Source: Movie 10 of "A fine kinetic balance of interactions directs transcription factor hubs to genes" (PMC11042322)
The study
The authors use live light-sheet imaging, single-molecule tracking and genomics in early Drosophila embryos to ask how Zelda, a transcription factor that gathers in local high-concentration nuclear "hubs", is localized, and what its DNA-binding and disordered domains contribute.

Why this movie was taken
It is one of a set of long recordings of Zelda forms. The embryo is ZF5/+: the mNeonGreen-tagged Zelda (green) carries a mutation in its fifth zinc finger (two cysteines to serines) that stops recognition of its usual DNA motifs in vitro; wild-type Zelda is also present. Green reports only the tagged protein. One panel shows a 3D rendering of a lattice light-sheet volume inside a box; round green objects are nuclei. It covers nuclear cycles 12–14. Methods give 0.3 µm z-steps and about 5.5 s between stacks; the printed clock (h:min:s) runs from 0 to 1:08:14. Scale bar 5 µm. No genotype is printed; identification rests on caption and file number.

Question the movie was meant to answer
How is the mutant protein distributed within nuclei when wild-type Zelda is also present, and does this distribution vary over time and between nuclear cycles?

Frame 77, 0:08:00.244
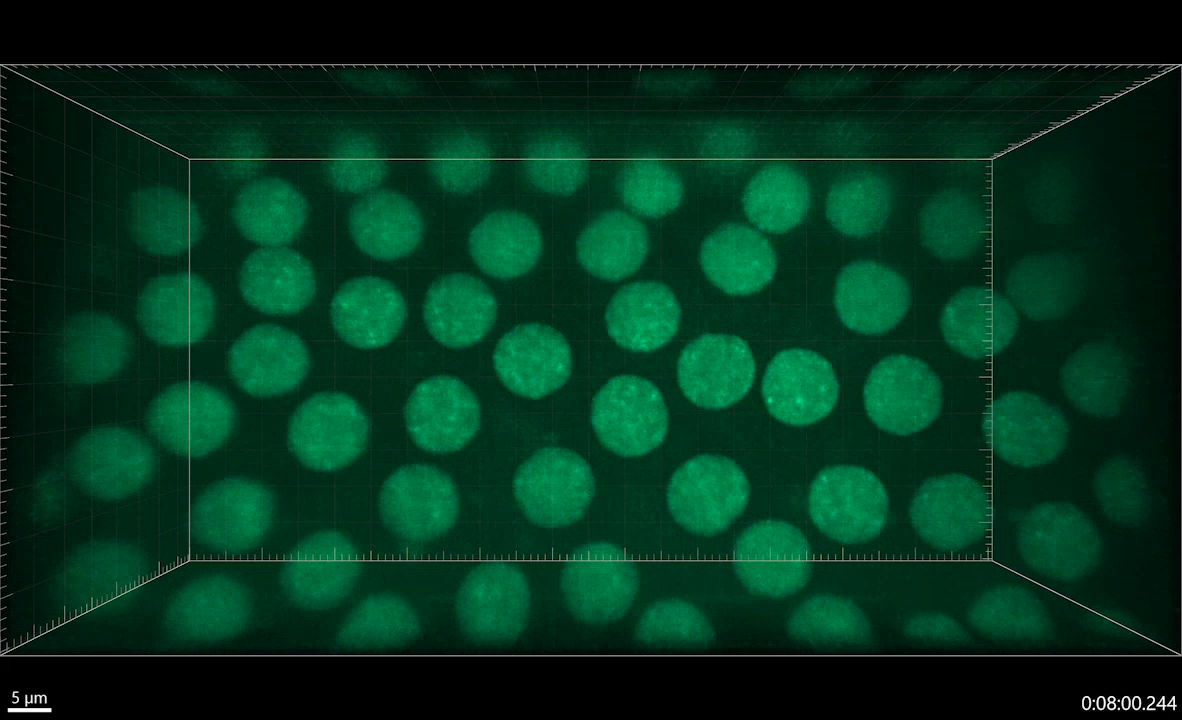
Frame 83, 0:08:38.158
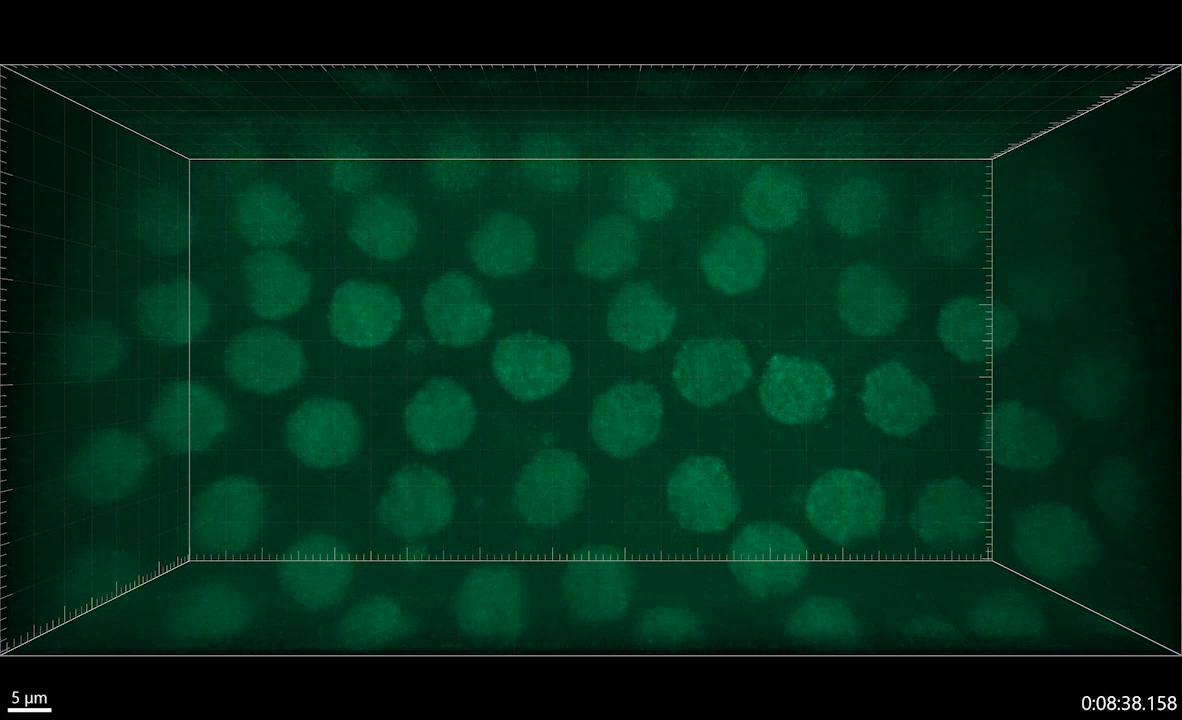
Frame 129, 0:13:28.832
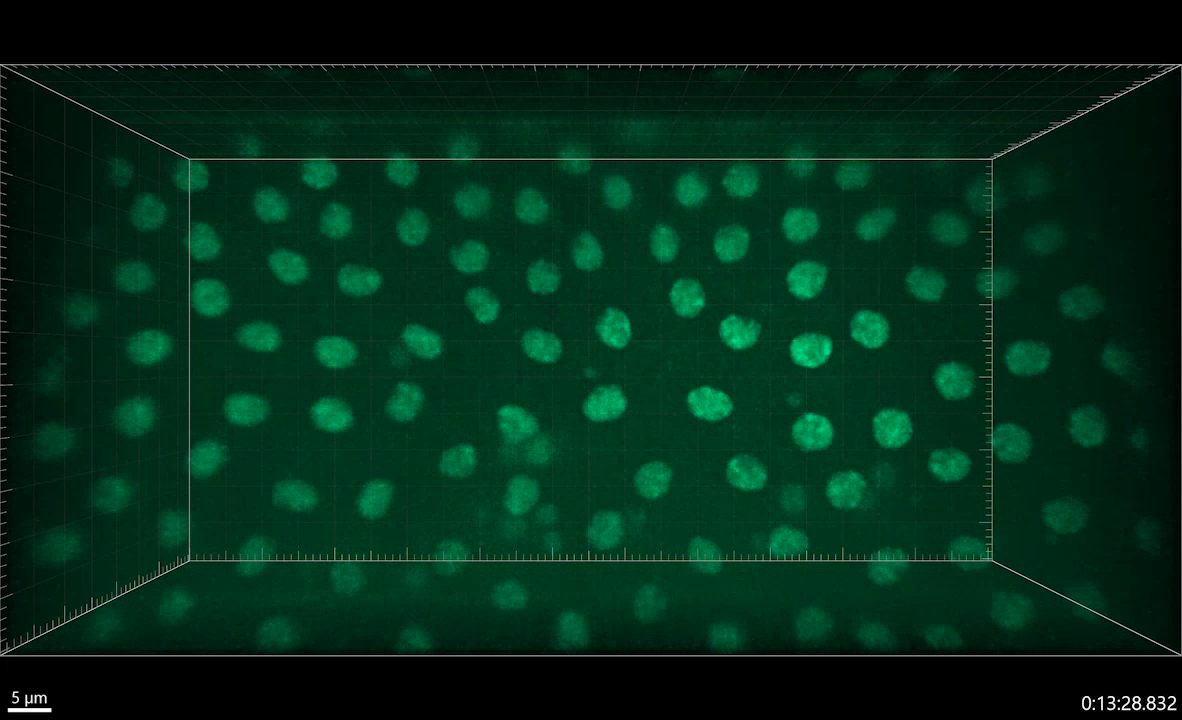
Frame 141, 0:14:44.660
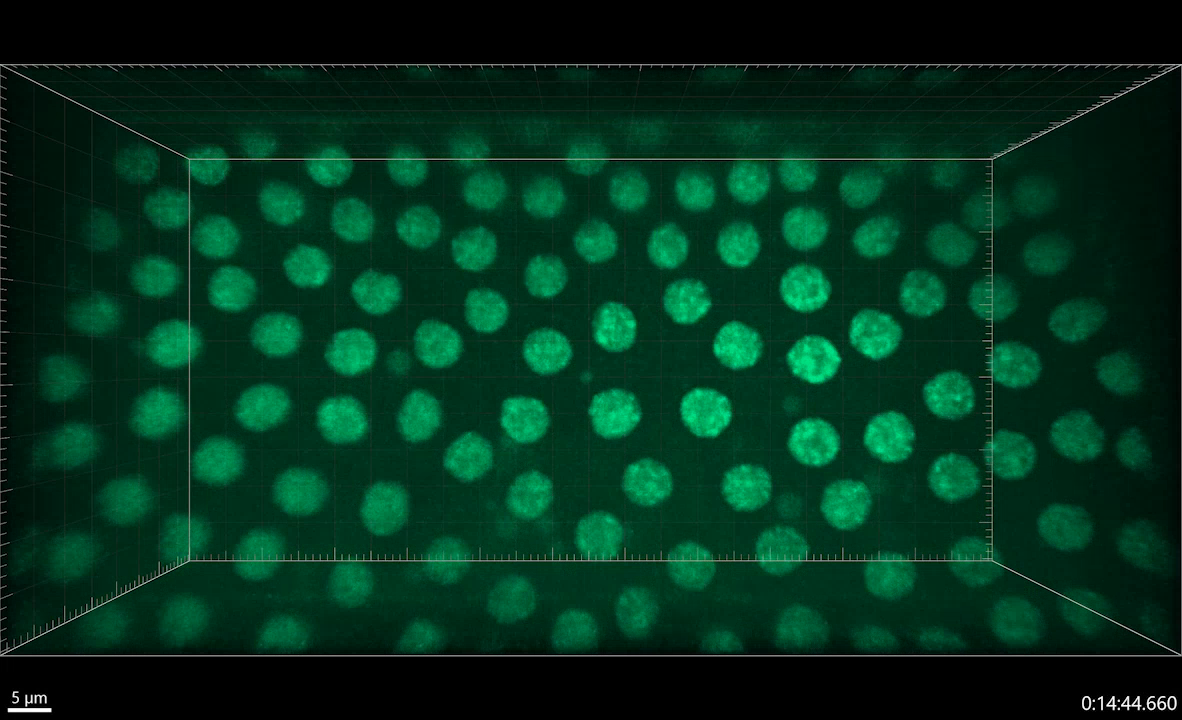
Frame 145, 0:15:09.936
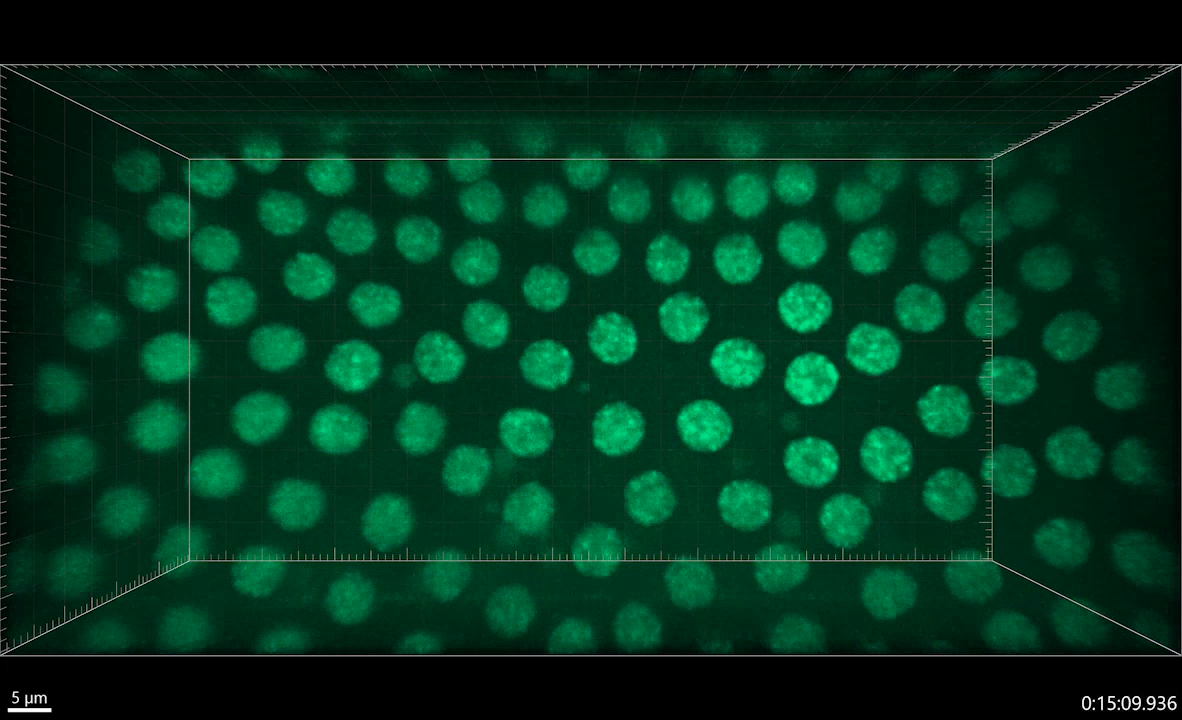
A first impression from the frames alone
Mutant Zelda leaves its foci before nuclei empty, at both mitotic entries. Seen: in both cycles, bright foci fade nearly together into a smoother nuclear haze (frames 75-77; 260-278) while nuclear edges are still sharp and the gaps between nuclei are dark. Most nuclear signal is lost only afterwards (frames 83, 287). Some grains linger, so the order is a tendency and not absolute. Established: wild-type Zelda is reported to stay with chromatin until the end of prophase (PMC6307861). Inference: without finger 5, the remaining contacts may be more sensitive to mitotic kinase activity or early condensation, so the mutant lets go earlier. Foci would then be lost by a regulated step separate from envelope opening.

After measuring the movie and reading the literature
Finger-5 mutant Zelda loses nuclear spots early
In two fly embryos carrying a DNA-binding mutant of Zelda, its bright nuclear spots blurred at the start of division while the nuclei were still about half full or fuller, whereas in one normal-Zelda embryo the spots stayed distinct as the nuclei emptied.

The decisive test, wild-type and mutant Zelda seen in the same dividing nucleus, cannot be made with these movies, and each genotype is represented by one long recording. The conclusions below are about four embryos.

Nuclei of the early fly embryo fill with Zelda each interphase and empty at each mitosis. The first reader noticed that a finger-5 mutant Zelda, imaged with untagged wild-type protein present, lost its spots before it left the nucleus. The smoothing is real. The strict order holds in only one of the two mitotic entries.

In the ZF5/+ embryo, spots blur while nuclear edges are sharp. Noise-corrected contrast falls to 0.60 of its steady value at the end of cycle 12 and to 0.75 at the end of cycle 13, with 58-65% of nuclear signal remaining, then rises as a fine grain is left. Texture shared by successive frames gives the same dip, and added noise does not remove it. Absolute focus strength reaches half before nuclear signal by 16 s in cycle 12 (21 of 22 nuclei), but by a non-significant 5.5 s in cycle 13. The two losses overlap, and envelope opening is not marked.

Homozygous ZF5 also dips, in 2 of 2 usable entries, but less, and mainly after noise correction; in cycle 13 its foci reach half later than the nucleus. Wild-type Zelda shows no clear dip in 2 of 2 entries and keeps visible spots on condensing chromatin. ΔIDR/+ shows none in 2 of 2. ZF1-6/+ was too noisy to judge. So 4 of 4 ZF5-containing entries dip against 0 of 4 others, but that is two embryos against two.

The simplest reading, inferred and not tested, is that specific DNA recognition helps hold some Zelda on chromatin through prophase. Steep concentration dependence of weak hubs is a serious rival. A mitotic kinase step has no evidence here.

The source paper excludes the last 20 frames of each cycle from its lifetime analysis because of early prophase. Its Fig. 4B shows lower late-interphase hub volume in homozygous ZF5, without ZF5/+ or nuclear loss. I did not see the panels of Figs S2 and S6. The nearest opened paper, PMC6307861, reports wild-type Zelda staying with chromatin until the end of prophase. What remains new is the mutant's different behaviour, a new case of the known dependence of mitotic chromatin contact on DNA-binding domains (abstracts only).

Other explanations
1. Concentration dependence: foci need many molecules and dissolve as the nuclear pool drops. For: contrast falls together with N. Against: contrast rebounds at lower N, and foci re-form at low N on exit (different chromatin state, viewed only). ~30%, can coexist with the main reading.

2. Embryo or imaging differences (noise, depth, display). For: one embryo per genotype; rendered video; the homozygote dip depends on the noise correction. Against: the ZF5/+ dip survives the persistent-texture and added-noise tests and is visible by eye. ~20%.

3. General prophase behaviour of all Zelda forms. Against: no dip in 4 of 4 wild-type and ΔIDR/+ entries. ~8%.

4. Continuation of the slow interphase decline of ZF5 hubs (source Fig. 4B). Against: ZF5/+ contrast is flat until about 50 s before half-emptying. ~10%.

5. A regulated step separate from envelope opening. Not shown: no envelope marker, nuclear signal already falling, lead significant in only 1 of 2 entries.

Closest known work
Nearest opened: PMC6307861 (passages). Wild-type Zelda leaves the nucleus in prophase and clusters fade as concentration drops, yet it appears to remain with chromatin until the end of prophase. Same stage; wild type only. Left as new: the finger-5 mutant form differs, with contrast falling while more than half the nuclear signal remains.

PMC11042322 (source, opened): interphase hub amounts and lifetimes of these mutants; late-interphase hub volume is lower in homozygous ZF5 (Fig. 4B).

PMC6281682 (passages opened): wild-type Zelda is not retained on mitotic chromosomes; no finger mutant in the passages read.

Not opened, titles/abstracts only: PMC12457614 (PBK evicts C2H2 zinc-finger proteins from mitotic chromosomes), PMC5337899 (mitotic phosphorylation reduces CTCF DNA binding), PMC10425459 (GATA2 mitotic retention through a zinc finger). Same kind of dependence, other proteins.

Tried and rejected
Half-time ordering is reported in full but not used as the main claim: significant in ZF5/+ nc12 only, null in nc13, reversed in homozygous ZF5 nc13. Uncorrected contrast is inflated by noise in dim nuclei, so noise-corrected and persistence measures were added. ZF1-6/+ was dropped: its a check contrast rise (relative 1.17-1.26) is formally against a DNA-binding explanation, but it is not noise-corrected, and by eye the nuclei look smooth late. The earliest ZF5 homozygote cycle was dropped (baseline scatter 0.245). Media-16 contains no mitosis. Mitotic exit was viewed only. The last paper-reading attempt failed because the budget was spent.

